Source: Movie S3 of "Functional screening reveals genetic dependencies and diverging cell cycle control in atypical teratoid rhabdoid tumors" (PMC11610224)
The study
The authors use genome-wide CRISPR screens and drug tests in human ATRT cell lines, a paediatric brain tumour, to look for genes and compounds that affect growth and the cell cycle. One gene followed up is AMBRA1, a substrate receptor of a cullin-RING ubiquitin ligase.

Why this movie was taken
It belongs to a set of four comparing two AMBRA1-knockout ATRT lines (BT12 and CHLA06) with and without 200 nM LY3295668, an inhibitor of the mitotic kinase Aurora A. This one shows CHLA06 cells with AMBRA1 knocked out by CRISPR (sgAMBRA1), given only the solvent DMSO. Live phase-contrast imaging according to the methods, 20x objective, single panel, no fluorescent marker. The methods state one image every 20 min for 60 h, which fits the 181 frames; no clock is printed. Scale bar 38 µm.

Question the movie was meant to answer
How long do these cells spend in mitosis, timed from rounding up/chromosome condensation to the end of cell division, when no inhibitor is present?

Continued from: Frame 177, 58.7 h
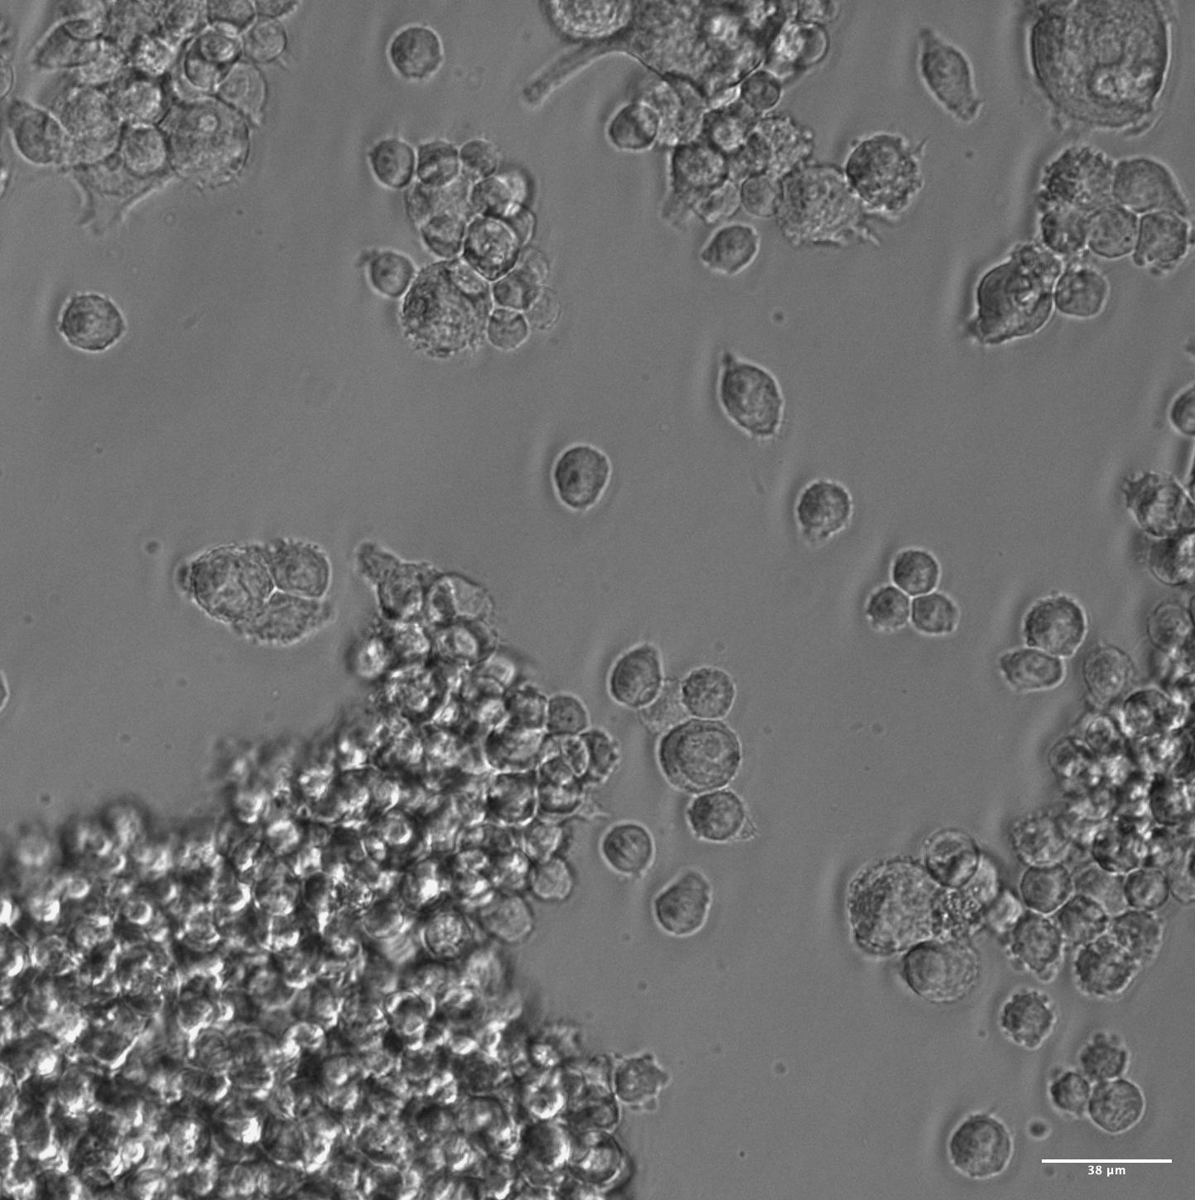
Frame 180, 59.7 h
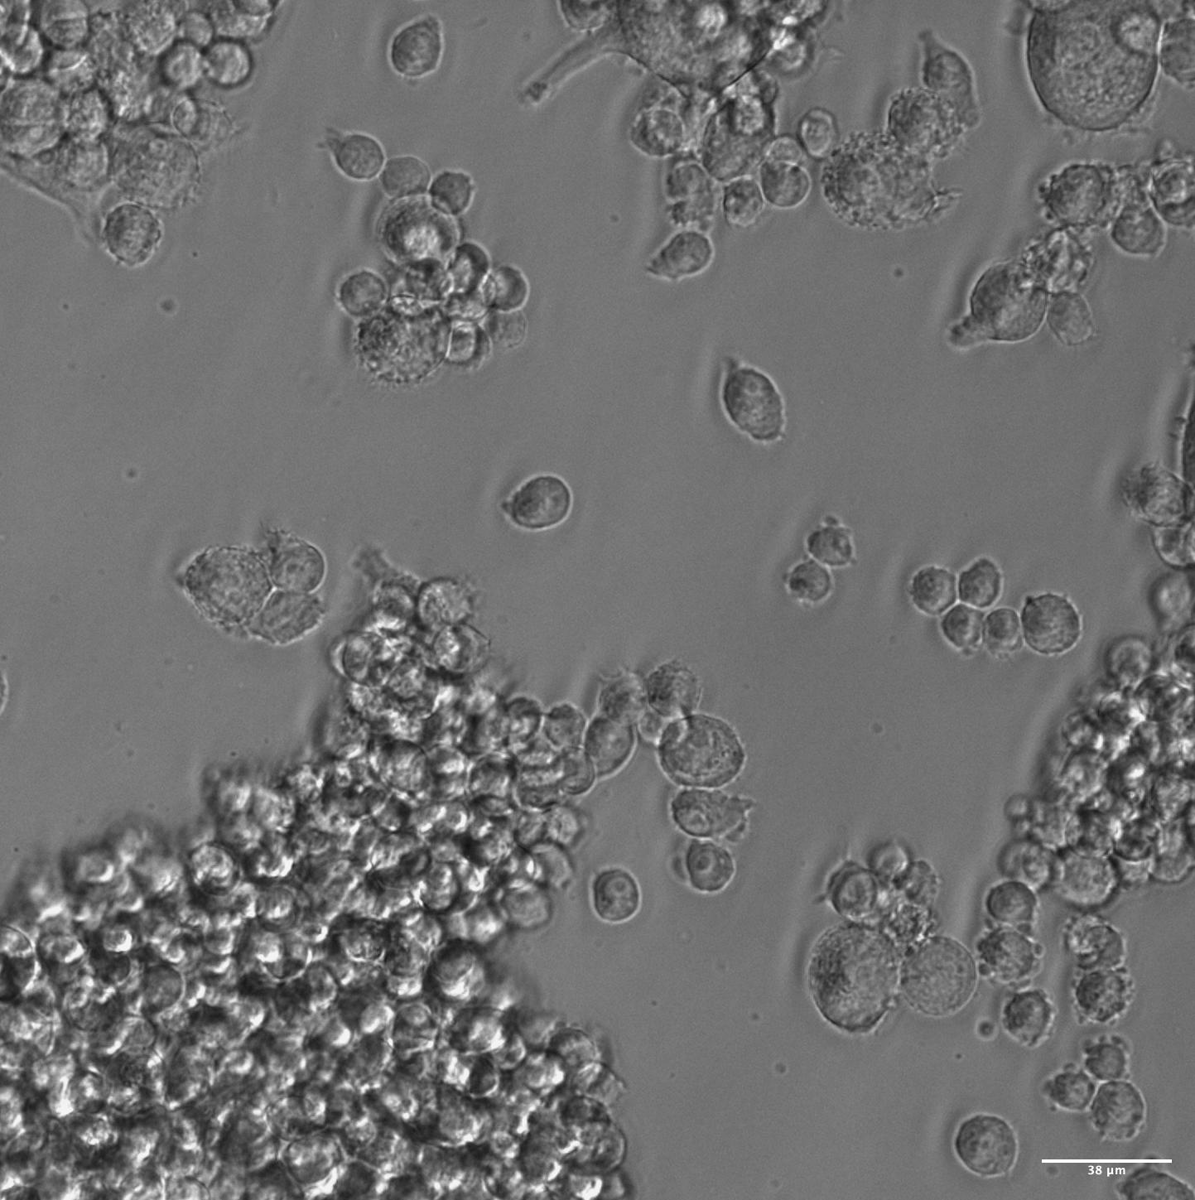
Another well-timed division completes here, and it is quick. The single cell split off from the isolated group, about 15-16 µm across, still has a ragged edge and slight tail at 58.7 h. It is smooth and round from 59.0 to 59.3 h, then replaced by 59.7 h by two touching cells of about 13 µm that together match its volume. The other three group members are all accounted for, having joined a neighbouring pair to make five, so arrival is unlikely. If that rounding was mitotic entry, mitosis lasted roughly 20-60 minutes, suggesting a spindle checkpoint satisfied without prolonged arrest, as expected with Aurora A uninhibited. The daughters' small blebs fit recent cytokinesis, but no plate or furrow is resolved, so entry remains inferred.

Elsewhere, cells trade contacts: a loose cell reaches the upper-left clump, and another joins the rosette beside the mound. The giant upper-right cell remains undivided.

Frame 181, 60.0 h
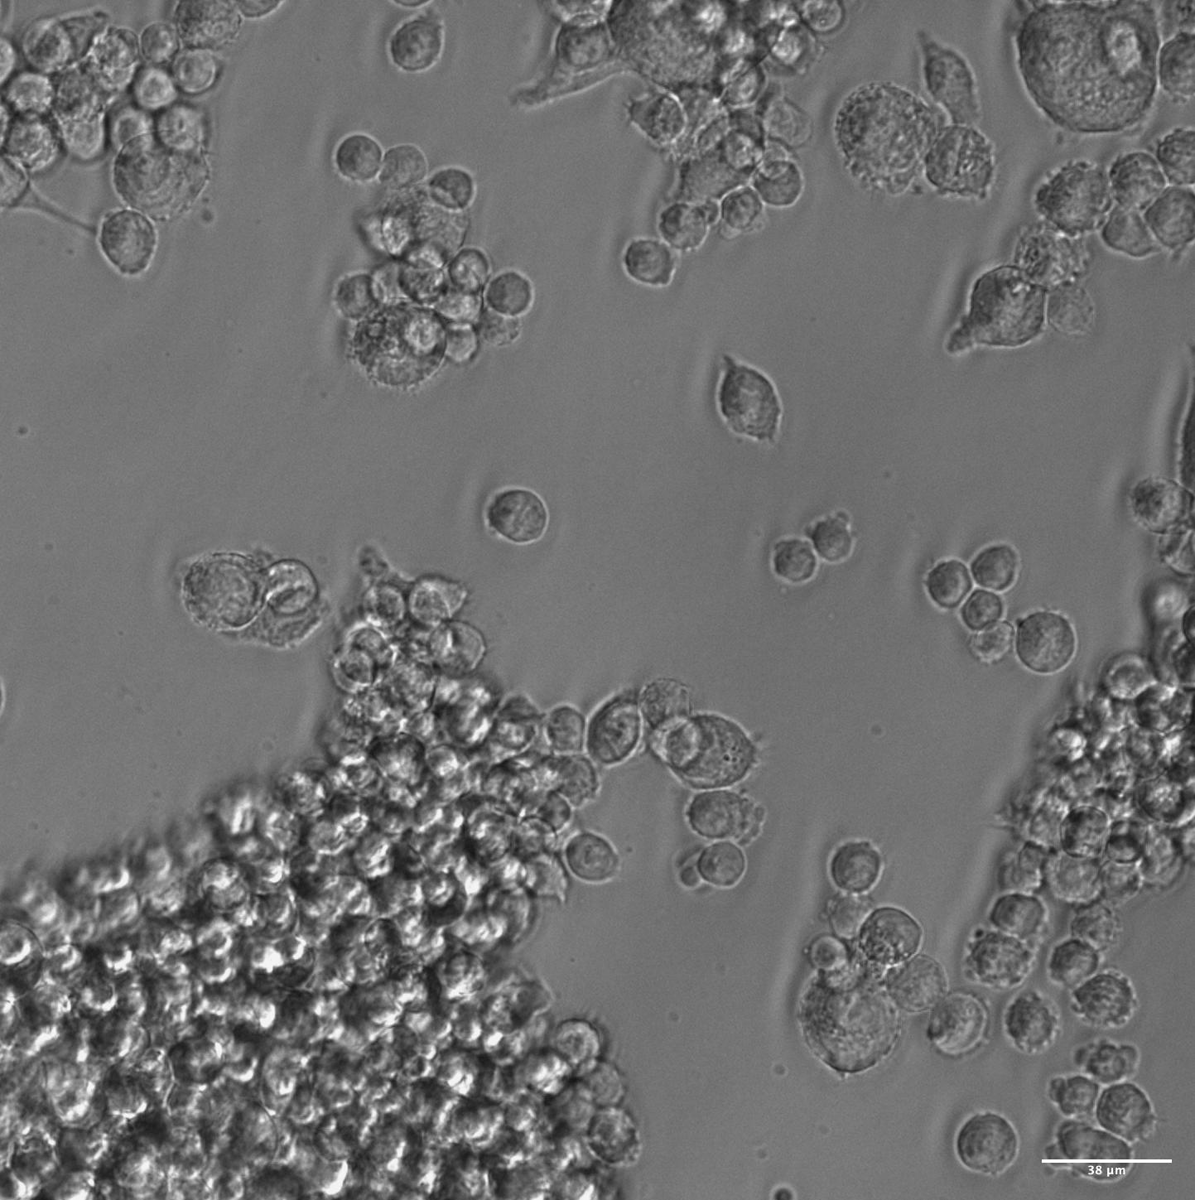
The division completed at 59.7 h holds to the end of the movie. Its two daughters, each about 13 µm, still touch and one keeps small blebs, while the neighbouring group still has five cells, so that estimate of roughly 20-60 minutes stands.

In the lower-right cluster, a round cell about 23 µm across gives way to two touching cells of about 18 µm with roughly its combined volume. A bipolar division of a large cell is possible, but the whole cluster reshuffled and a hidden cell could have emerged. In the trio left of the mound, a lens-shaped body appears in one cell; it looks broad for a metaphase plate, so overlap is likelier.

Several tailed cells round up without dividing, again tying rounding to motility. Overall, this knockout baseline offers about fifteen probable divisions among cells that can be followed. Those with both ends bracketed all fit within about 80 minutes, none shows a mitotic arrest, and the giant cell remains undivided.

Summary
These SMARCB1-deficient-type tumour cells divide, crawl and adhere to one another more than to the dish. From 0 h they were mostly round singles and small clumps. By about 15 h, contacts between cells gathered them into clusters, which fused by 37 h and formed a multilayered mound by 51.7-60 h. Its growth mixes merging, drift and probably proliferation, in proportions this movie cannot separate. Contacts formed and broke within tens of minutes.

About fifteen probable divisions could be followed outside the dense mounds, completed by about 3.3, 6.3, 8.3, 9.7, 17.0 (two cells), 22.0, 26.3 (two cells), 36.7, 37.7, 46.7, 49.3, 54 and 59.7 h. Each was inferred from one cell giving way to two, in most cases sharing its volume. In other cells, AMBRA1 loss stabilises cyclin D and enhances S-phase entry [PMC12304916], while Aurora A helps build the spindle. Here Aurora A was uninhibited and the cells completed mitosis promptly. A few cells probably died, while at least one very large one persisted undivided.

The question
The movie answers this reasonably well for single cells. In ten divisions both ends are bracketed. The cell becomes smooth and round, in the large cells as the nuclear outline disappears, and one to four images later there are two, often blebbing, daughters. Each lasted no more than about 60-80 minutes, and a common value of 40-60 minutes fits all ten. Examples are 20.7-22.0 h (40-80 minutes), 24.7-26.3 h in a cell of about 32 µm (about 40-80), 36.7-37.7 h (20-60) and 58.7-59.7 h (20-60). None shows prolonged arrest. The 20-minute sampling limits precision, entry is mostly inferred from rounding, and no furrow or certain plate was resolved. Isolated cells are over-represented because mounds hide divisions, and drug or AMBRA1 effects need the companion movies and an AMBRA1-intact control.

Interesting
First, very large cells differ in fate. A cell of about 32 µm with one nucleus divided in two at 26.3 h, whereas a giant upper-right cell, if it is the same one throughout, widened from about 32 µm at 30.7 h to about 42 µm at 60.0 h without dividing. An oval cell with two nucleus-like outlines at 1.0-2.0 h hints that failed cytokinesis could be one source. The giant might be endoreplicating, or simply flattening; it is partly out of field, so confidence is low to moderate. A FUCCI reporter, DNA-content measurement and wild-type controls would test this.

Second, rounding has two meanings here. Motile cells often round and then regrow tails, as the one shed at 56.0-57.0 h did, whereas dividing cells lost their blebs or tails, became smooth and split within about 80 minutes. Interphase rounding probably reflects cycles of adhesion and actin contraction; I am fairly confident. H2B and LifeAct reporters would separate the two.

Third, one sister born at 22.0 h at the far right probably divided again by 49.3 h, about 27 h later, while the other had not divided by then. If AMBRA1 loss shortens G1, this cycle is still not obviously fast, but it is one cell. Lineage tracking with a wild-type control would show whether sisters differ and where the time goes.

